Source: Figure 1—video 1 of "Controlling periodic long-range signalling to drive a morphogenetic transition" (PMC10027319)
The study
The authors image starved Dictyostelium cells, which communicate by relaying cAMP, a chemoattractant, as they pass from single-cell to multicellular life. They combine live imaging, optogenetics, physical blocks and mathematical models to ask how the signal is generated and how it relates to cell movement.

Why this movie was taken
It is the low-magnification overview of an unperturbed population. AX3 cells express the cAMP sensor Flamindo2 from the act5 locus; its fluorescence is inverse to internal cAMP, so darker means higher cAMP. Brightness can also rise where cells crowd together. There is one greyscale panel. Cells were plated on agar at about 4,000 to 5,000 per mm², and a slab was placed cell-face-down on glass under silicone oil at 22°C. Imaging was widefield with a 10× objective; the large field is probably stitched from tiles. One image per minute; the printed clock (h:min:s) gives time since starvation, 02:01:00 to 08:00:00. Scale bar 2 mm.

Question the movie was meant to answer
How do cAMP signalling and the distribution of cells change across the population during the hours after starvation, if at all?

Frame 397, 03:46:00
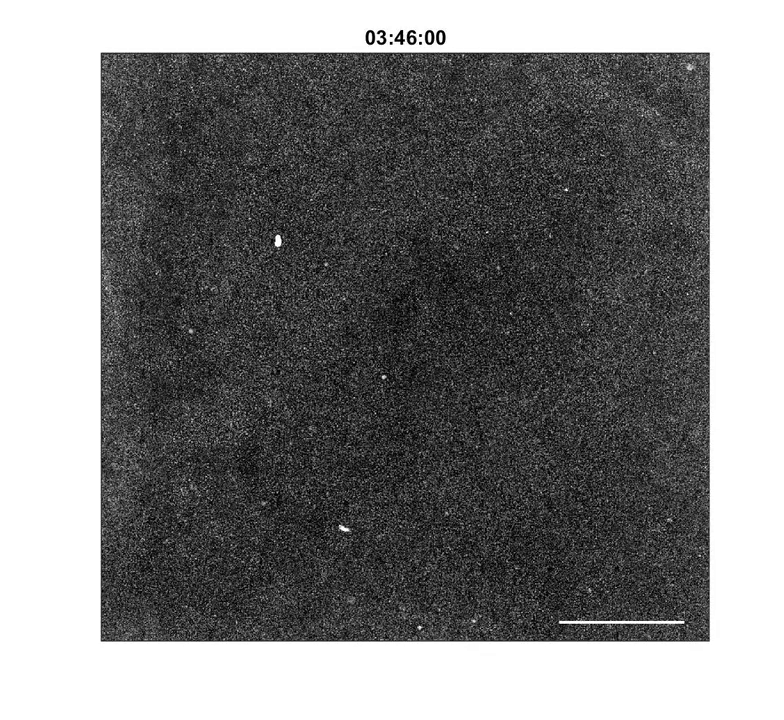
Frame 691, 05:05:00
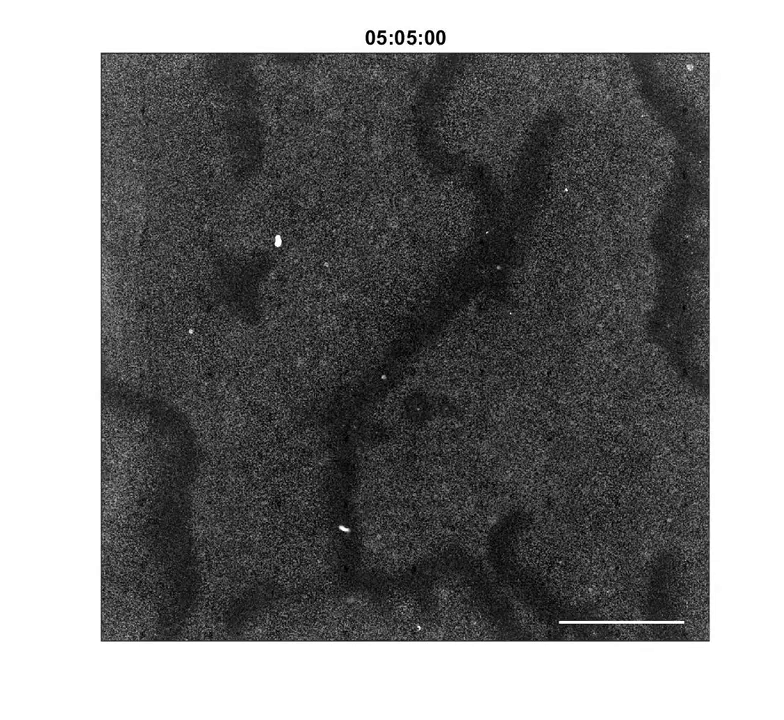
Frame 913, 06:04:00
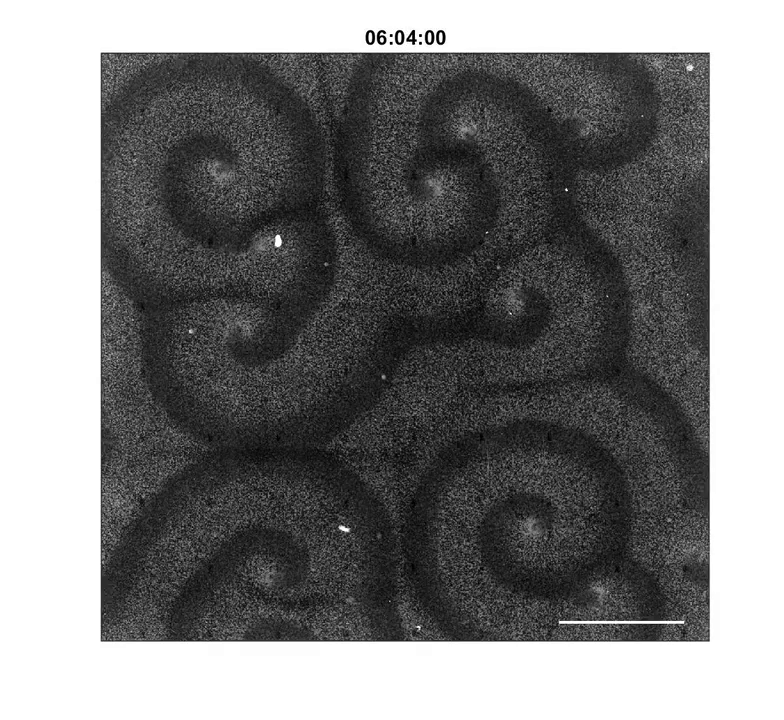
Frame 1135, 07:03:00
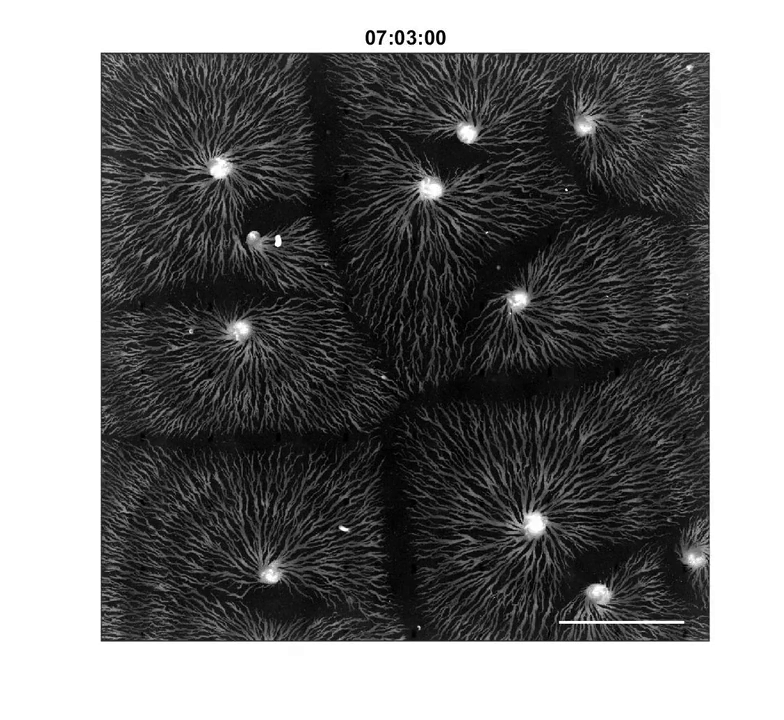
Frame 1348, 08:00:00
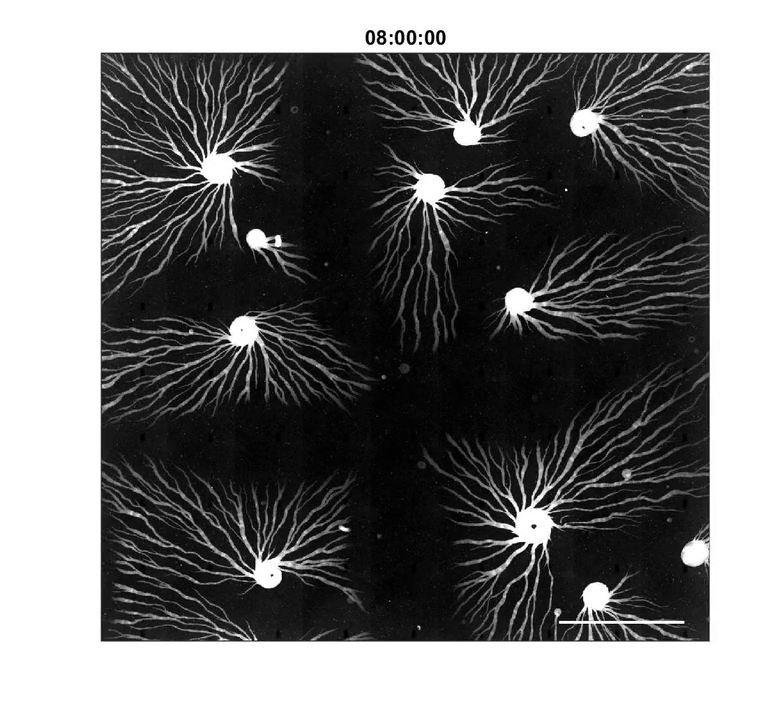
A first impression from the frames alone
Small round bodies stay behind in the emptied corridors, one apparently left by a withdrawing stream end. Seen in frames: at 07:19-07:29 a small rounded knob sits at an outer stream end. At 07:39, 07:49 and 08:00 the stream ends have withdrawn, and a faint disc, very roughly 0.1-0.15 mm across by the scale bar, stays at about the same place. It is distinct from the nearby inert speck. Several other faint discs show in cleared ground by 07:49-08:00. The notes treat the corridors as simply emptied. Inference: where territories meet, cells get weak or conflicting directional cues, so a small group could round up by adhesion and become a stranded micro-aggregate or a late secondary centre. Out-of-focus debris uncovered as cells leave is the main alternative.

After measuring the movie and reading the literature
Small cell clumps stranded as streams retreat
As streams of starving slime-mould cells drain toward their mounds, small knots in the streams round up and, in four of the six seen in one movie, are left isolated on bare ground, where they come to look like faint rings.

What cannot be settled comes first. The images do not resolve cells, there is no focal stack, the movie stops at 08:00, and no other movie opened covers emptied corridors. The cause of stranding is therefore untested, and the ring look could be optical.

What is seen is clear. Late in aggregation, streams shorten toward their mounds and leave bare ground. Some round objects there were always present, or are faint constant discs that simply become visible. Six others are different: none of the six stands out before about 07:05, and each then appears as a knot in or beside a stream and rounds up. Four of the six end isolated; two stay joined to streams and brighten to the end.

In the disc the first reader described, a stream end about 0.5 mm long retracts into a knot that hardly moves, between 07:04 and about 07:50. The disc widens from 111 to 171 um and nearly doubles in brightness, then levels off. It was a knot within the stream that the end drained into, not the tip itself. Tracked inflow is one case of four. Two more isolated bodies gain brightness and the fourth does not, so debris is less well excluded for that one. Cell clusters formed in place remain the best account. A pit or bubble that catches cells is possible.

The suggested cause, conflicting cues where territories meet, is not borne out by position: one of six lies at a clear three-way junction.

Two later features need care. The isolated discs become ring-like: in two of four the centre falls to background, in two only partly, and in neither attached body. In-focus specks keep their shape. Local defocus fits the fourth body about as well as real hollowing, and size differs between isolated and attached bodies. As for signalling, none of the four isolated discs has a rhythm above bare ground, but the test would miss oscillations under 3.5-5%, and only one of the two attached bodies passes it. Whether they are secondary centres cannot be told.

The paper does not mention these bodies in the passages searched, and its only figure of this experiment stops at 07:30 at small size. A supplement from another experiment shows scattered cells in cleared ground, no round clump. Stream breaking into small aggregates is known, at about 10 h in wild type and more strongly in a mutant. What is left is an early, tiny case of it with an unexplained ring-like change, in one movie. A focal series with a nuclear marker past 08:00 would decide it.

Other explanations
(1) Out-of-focus debris uncovered by leaving cells: explains the background discs; for A-C it fails on late onset and growth; for D it is weaker as D gains no brightness, though D was not seen before about 07:12 and changes shape. About 5% for A-C, 10-15% for D. (2) A non-fluorescent pit, bubble or gel fragment at the agar-glass interface that catches cells: fits fixed place, roundness and dark centre; not seen beforehand but not resolvable. About 20-25%, and compatible with clumping. (3) Ring as local defocus when a small body leaves the focal plane: fits D best (diameter up, brightness constant, peak down) and the falling brightness of C after 07:45; specks stay sharp, so it must be local; separation needs a focal stack, which does not exist. (4) Gain or saturation: no clipped pixels in A-D; static specks steady after isolation. Black holes in two big mounds lie in clipped areas and are not used. (5) Size rather than isolation: H and I are brighter and stay solid, so isolation and size are confounded. (6) Tile artefact: no shared phase.

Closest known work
Nearest: PMC6592521 (opened, passages): wild-type streams begin to break at about 10 h, and tert-null streams fragment while aggregating into small mounds. Same: parts of streams become separate small aggregates. Different: here from about 7 h, 0.1-0.17 mm, in an unperturbed AX3 field, with a ring-like end look. PMC3341216 (opened, passages): aggregate size depends on adhesion, cAMP relay and counting factor; no stranded stream knots in what I read. PMC4184345 (opened, passages; 15% figure from its abstract): up to 15% of starving cells stay out as single motile cells, not clumps. PMC6478855 (opened, passages): cAMP waves persist in streams and mounds. PMC6408547 and PMC3642071 (abstract openings only): spontaneous centres; clumping versus streaming. Searches for hollow small aggregates found nothing specific. Left as new: only the early stranding of tiny knots with a ring-like change, 4 bodies in one movie.

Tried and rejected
Debris as a full account of A-C, and tile positions. An earlier claim that isolated bodies lose their rhythm: withdrawn, because the sensitivity test shows it is underpowered and I fails the positive control when centred (0.90 in a check, 0.52). An apparent 3-min rhythm before isolation: the lawn has it too, and so does speck F. All four hollowing equally: withdrawn, 2 clear and 2 partial. Mound holes as support (clipped). Fixed-aperture totals for B, whose centre estimate was pulled by a stream, replaced by segmented values. All isolated bodies gaining brightness: false for D.

